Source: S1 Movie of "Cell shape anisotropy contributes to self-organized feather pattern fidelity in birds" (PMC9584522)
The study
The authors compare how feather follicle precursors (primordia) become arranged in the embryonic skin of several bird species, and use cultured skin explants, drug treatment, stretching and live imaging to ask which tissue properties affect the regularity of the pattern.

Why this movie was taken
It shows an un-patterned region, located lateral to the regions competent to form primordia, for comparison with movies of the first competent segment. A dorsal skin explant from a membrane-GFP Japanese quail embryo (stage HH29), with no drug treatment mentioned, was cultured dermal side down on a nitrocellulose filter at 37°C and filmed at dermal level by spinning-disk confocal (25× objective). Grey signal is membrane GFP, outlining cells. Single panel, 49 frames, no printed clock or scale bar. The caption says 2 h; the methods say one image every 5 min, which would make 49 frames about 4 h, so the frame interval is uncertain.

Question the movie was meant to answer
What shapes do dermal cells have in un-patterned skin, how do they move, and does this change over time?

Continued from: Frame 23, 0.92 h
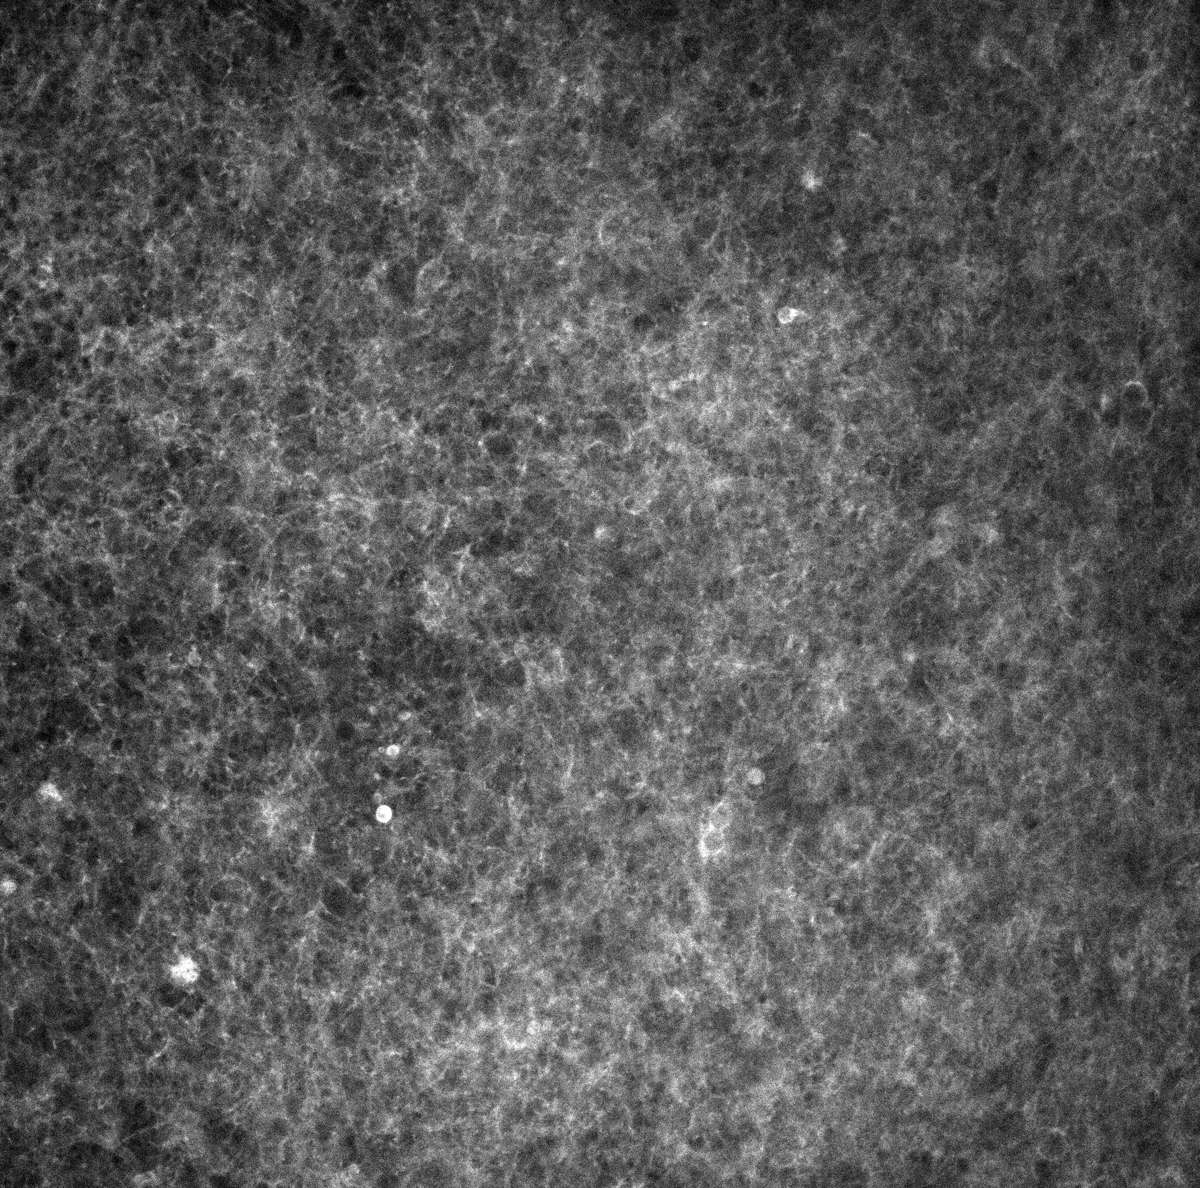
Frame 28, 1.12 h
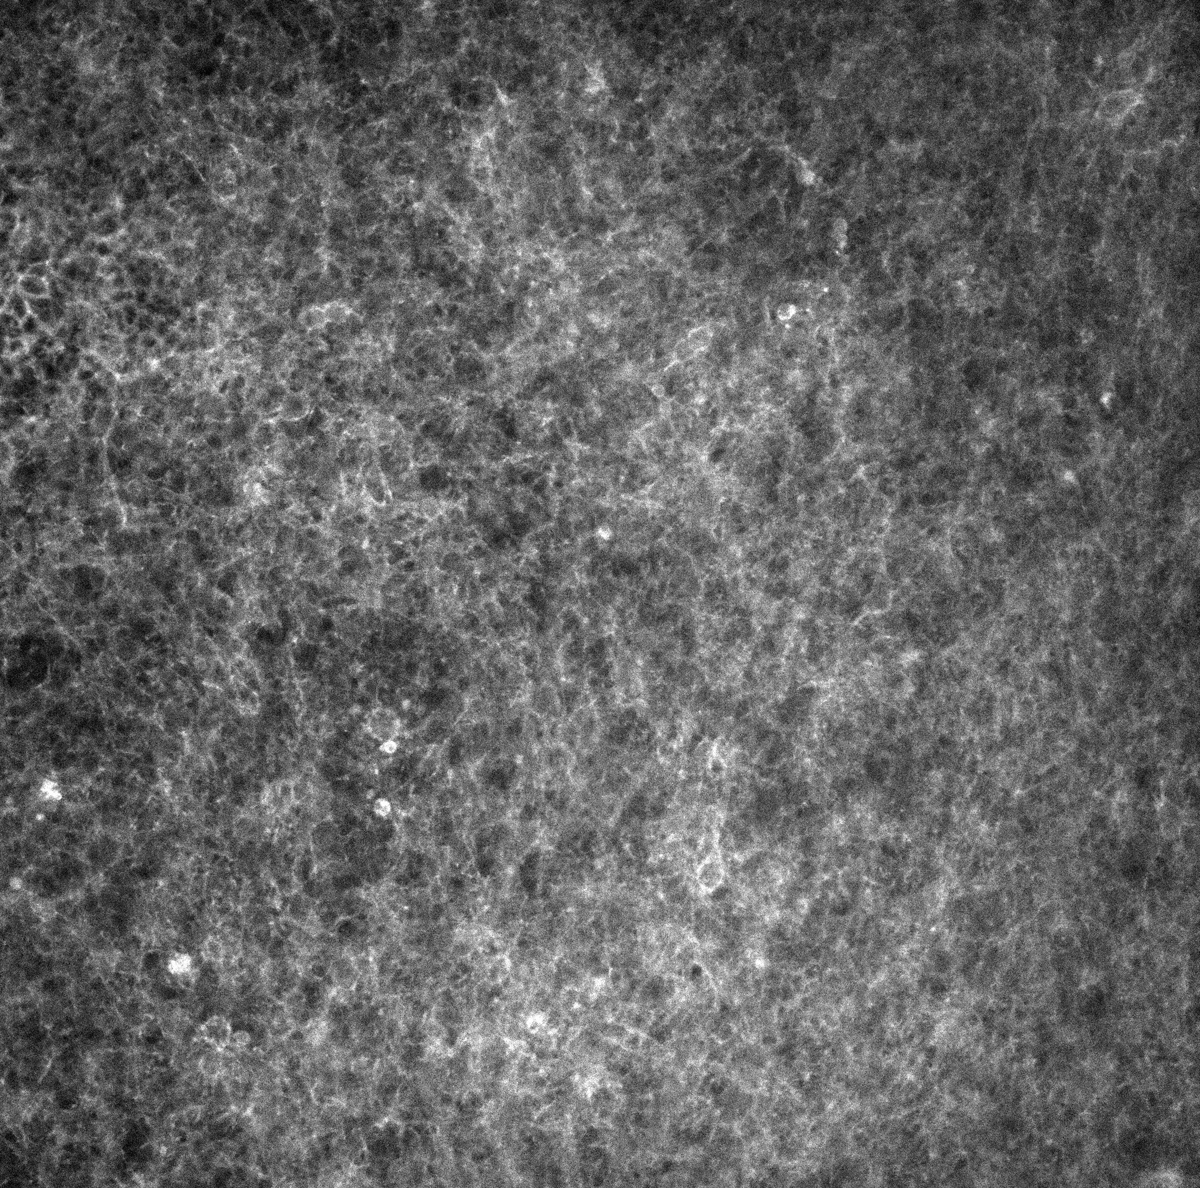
Dermal cells keep rounding and dividing at scattered sites, in a dermis that is mostly stationary. The clearest sequence is toward the upper right: one cell becomes a ring, lengthens, looks like a touching pair and then merges into the mesh, all within about four frames. Nearer the middle, a rounded cell becomes an oval with a tapering tail, and a third ring collapses to an arched streak. These two could be respreading daughters or cells leaving the section.

The stacked pair seen earlier blurs. Two teardrop outlines joined by a strand later occupy its neighbourhood; they may be daughters moving apart along a retained process, but the link between them cannot be traced.

The apoptotic-looking beads hardly travel. The smooth sphere becomes lumpier, while a scalloped profile emerges beside the upper bead, possibly a phagocyte or a neighbouring cell entering focus. Some cells show long, thin processes, yet no shared axis or condensation forms. The returning edge honeycomb again suggests epidermis in the section. Its cells move together, another third of a rounded-cell diameter along the edge, so this layer is sliding, or tilting through the section, past dermis that barely moves.

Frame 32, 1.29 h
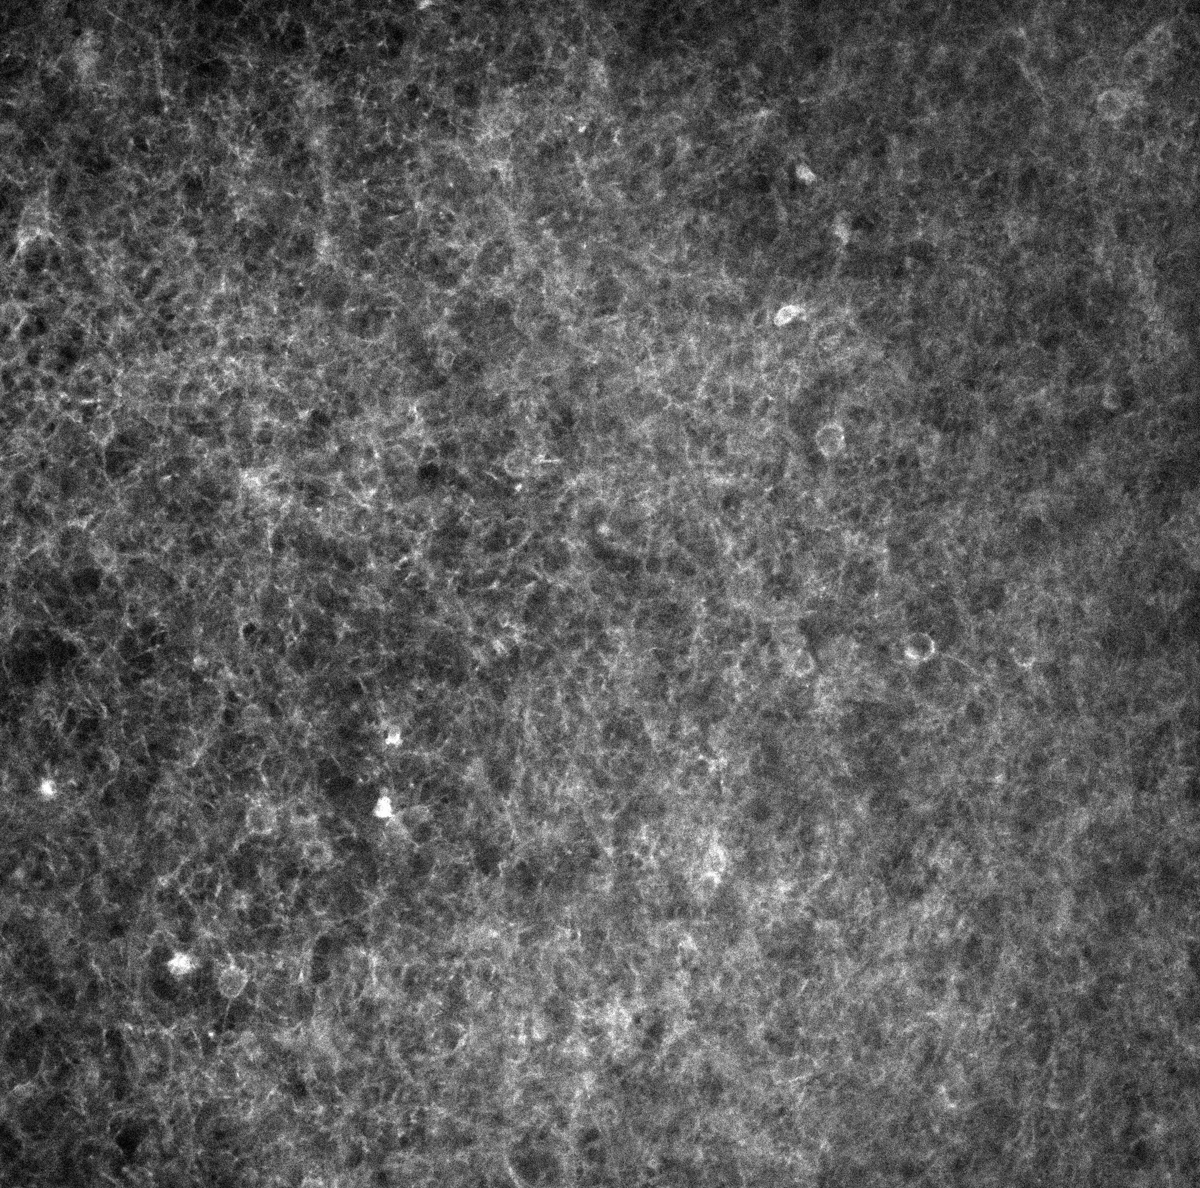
Mitotic rounding and corpse clearance still dominate, in a dermis that does not condense and, away from one edge, does not flow. The lower of the two joined teardrops becomes a bright ring at the same site and holds it for about three frames. It then gives way to a smaller ring beneath a second faint outline, before dissolving. This corrects the earlier suggestion of separating daughters: it was more likely a cell rounding into mitosis while keeping a process, and the last profile may be a stacked pair.

Left of the beads, two neighbouring cells round almost together, one trading a ragged outline for a clean ring, then both shrink and roughen. They may be dividing or leaving focus; close timing could mean they are sisters. Toward the upper right, an angular cell rounds up more gradually.

Around the lower sphere, small fragments scatter and then give way to one dense body with a fan of membrane beside it, which supports phagocytic gathering, though not proof. Elsewhere a compact body opens into a crescent-rimmed ring near a thin process, so not all compact bodies are inert debris.

At the honeycombed edge the tissue keeps sliding the same way, by about a quarter of a rounded-cell diameter.

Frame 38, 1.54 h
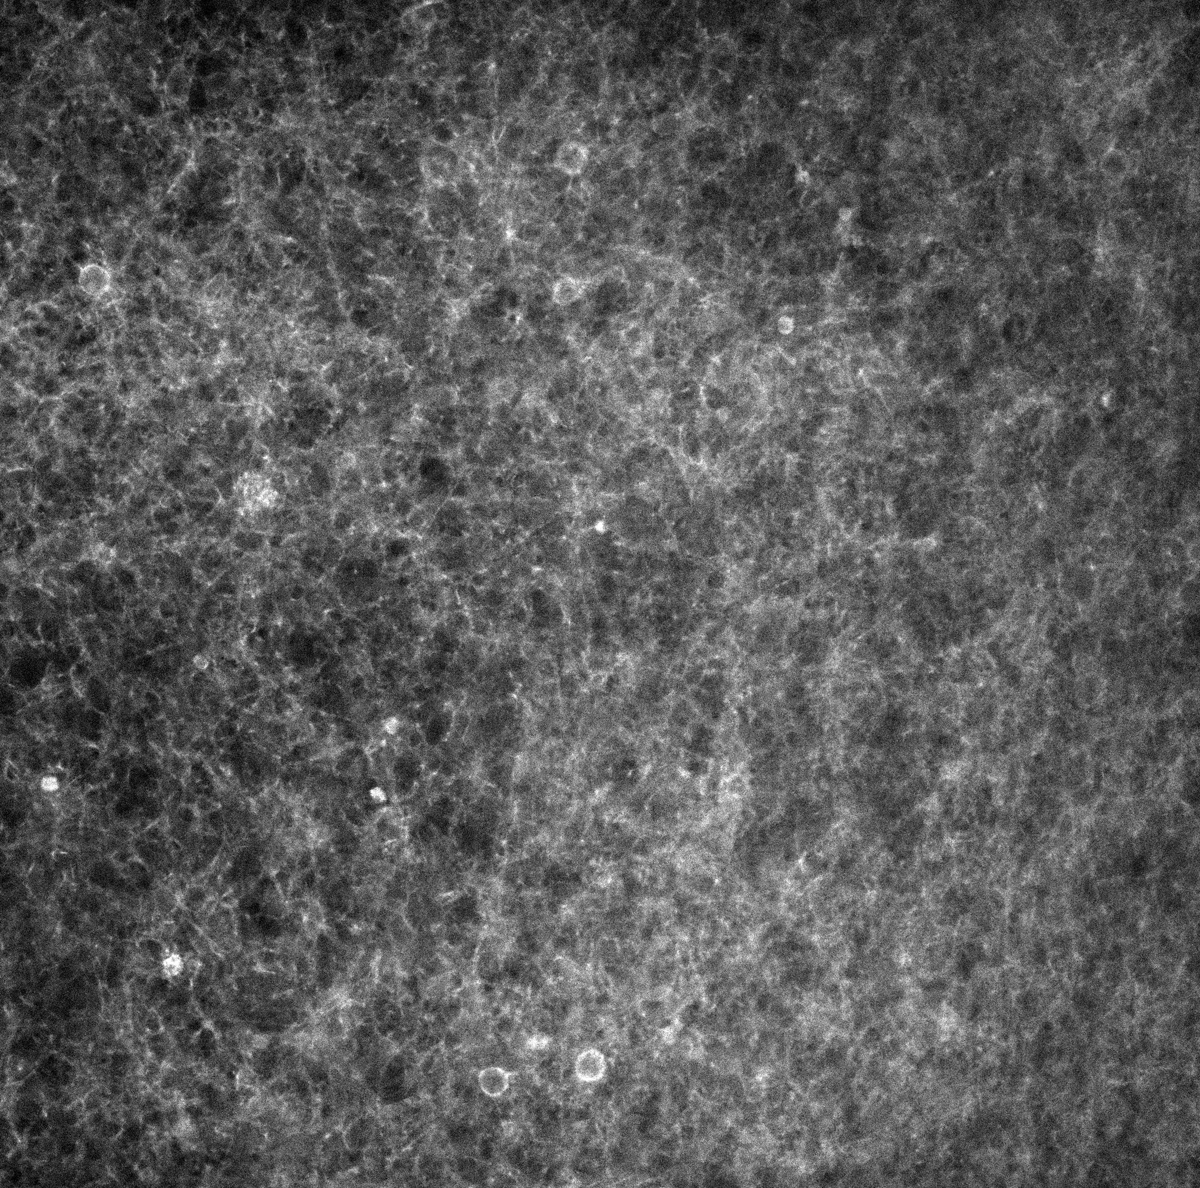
Dermal cells keep dividing in place while dead material is processed, still without condensation. Beside the lower bead, the fan of membrane gives way to a clean ring for two frames, then to a ragged, spiky profile. This weakens my earlier phagocyte reading: the fan may have belonged to a neighbour that rounded for mitosis and respread, although I cannot resolve two daughters.

The clearest division is at the edge where the honeycomb had been: a cell rounds into a ring, becomes a touching pair in one step, and merges into the mesh a frame later. Further toward the lower left, a ring next to another bright body lengthens and vanishes into the mesh, as in division. Near the bottom, two neighbouring cells round one frame apart and stay round, one with a short process; such close timing could be chance. New rings also appear singly in the upper dermis. The edge tissue continues its slow slide, about a quarter of a rounded-cell diameter, and the rest stays put.

The lower bead shrinks, and the body at lower left breaks into granules, consistent with corpse breakdown, though focus may contribute. A wispy patch at left becomes a rounded, speckled mass, perhaps a blebbing cell or debris-laden macrophage; being single and granular, it does not resemble a condensation.

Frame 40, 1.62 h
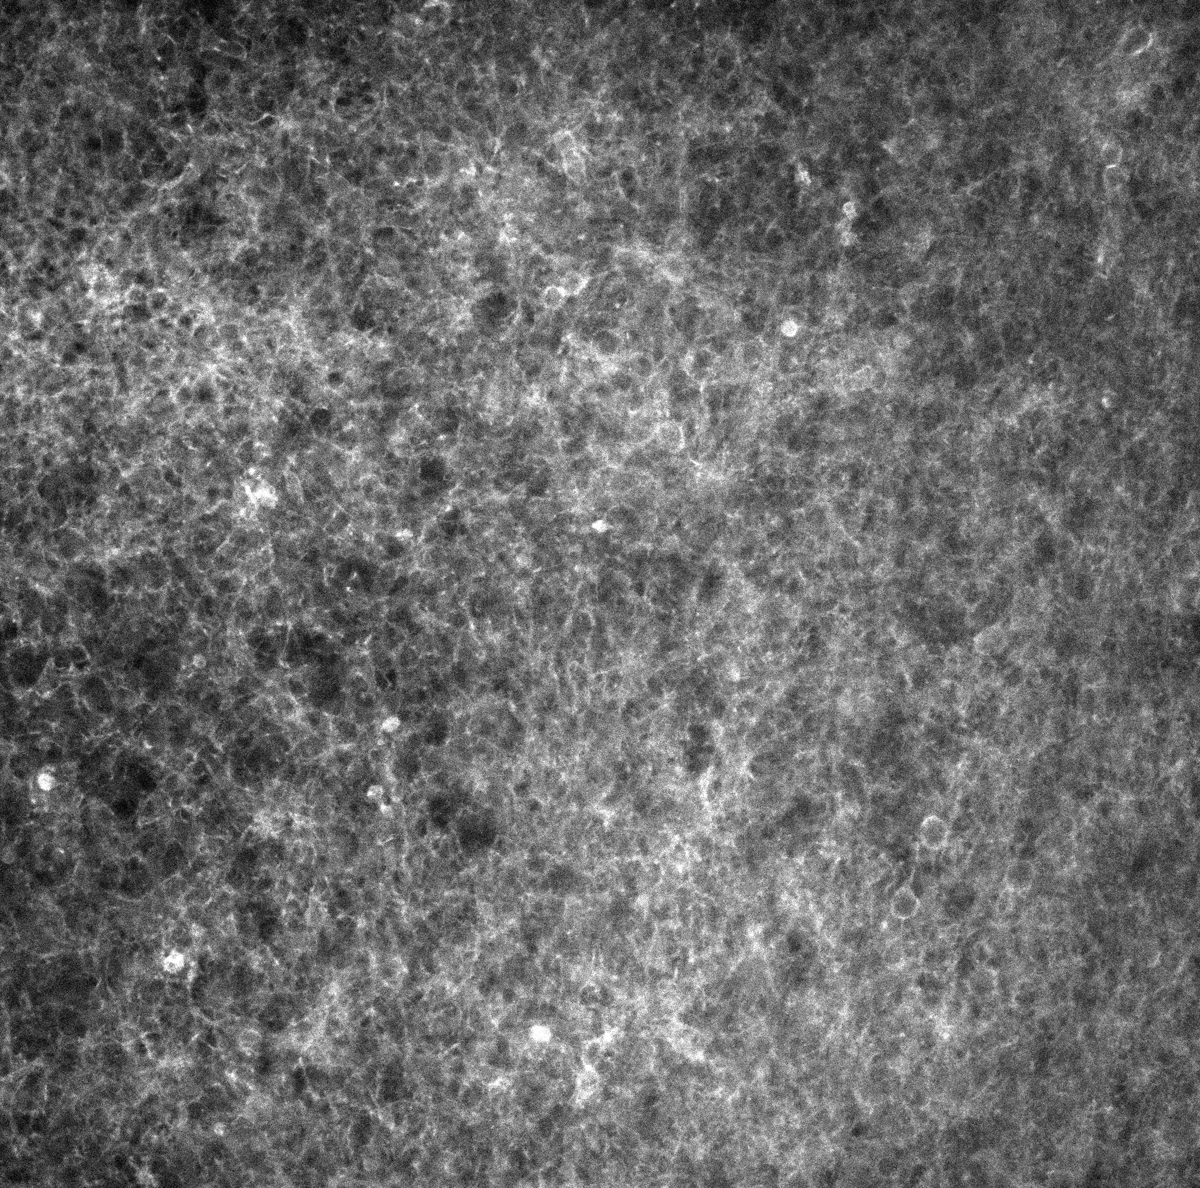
Several dermal cells leave mitosis almost together, each in its own place, so the tissue adds cells without visibly displacing their neighbours. Of the two rounded neighbours near the bottom, the right-hand one becomes a stacked, touching pair and then an irregular, branched bright profile, which fits cytokinesis followed by quick respreading. Its neighbour turns ragged and merges into the mesh with no split visible. At upper left, a ring lengthens obliquely and is gone by the next frame; in the upper middle, another becomes an oval, then a smaller ring beside a short streak, probably also a division. Two fresh rings at lower right, the lower one drawn into a teardrop by a process, are probably entering mitosis; as before, the process does not make them sisters.

The speckled mass at left contracts into dense, uneven clumps, which favours a dying cell, though a debris-laden macrophage remains possible. The lower bead breaks into smaller, dimmer bodies. Processes still share no axis, and no condensation appears. The edge tissue above the speckled mass is still sliding toward it, a small step in these two intervals but in the same direction as before.

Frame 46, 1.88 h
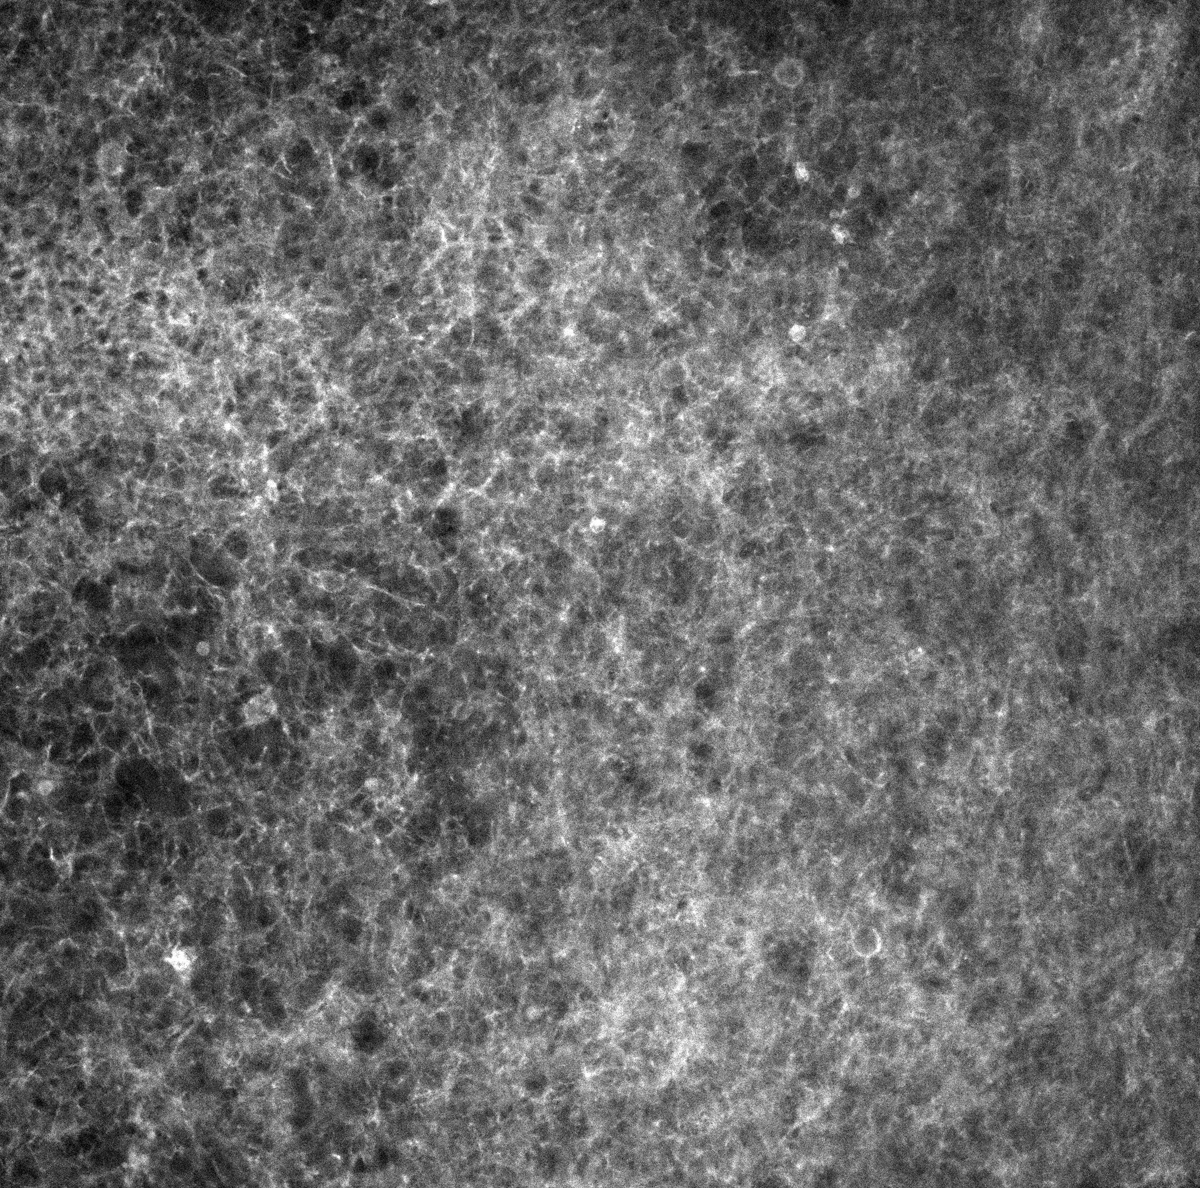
Dermal cells go on dividing singly and in place while dead material is cleared, but the tissue at the upper left edge is now sliding faster. It moves more than half a rounded-cell diameter, still in one direction along the edge, while the lower-left dermis creeps slightly the opposite way and the right side stays still. In chicken skin, loose lateral dermal cells do move collectively toward the midline (PMC6383868). Here the body axes are not marked, so relaxation of the explant or a tilted layer changing depth are equally possible.

Of the two rings at lower right, neither splits visibly before merging into the mesh, and further rings appear nearby for only a frame or two. At upper left, an oval cell rounds over about two frames, narrows as if constricting, then fades to a dim oval; this may be a division, but no daughters are resolved. Left of the middle, a cell body holding a long process rounds briefly and then looks spindle-shaped again, so rounding here need not mean mitosis.

The clumped mass shrinks steadily to a few small bodies, which supports a dying cell being broken down or engulfed. The compact body near the bottom and the paired beads also fade, although focus may contribute. A ragged, granular cell newly seen at left could be a macrophage or a cell starting to round. Several long processes near the spindle-shaped cell run roughly parallel, a local alignment not shared across the dermis. No condensation forms.

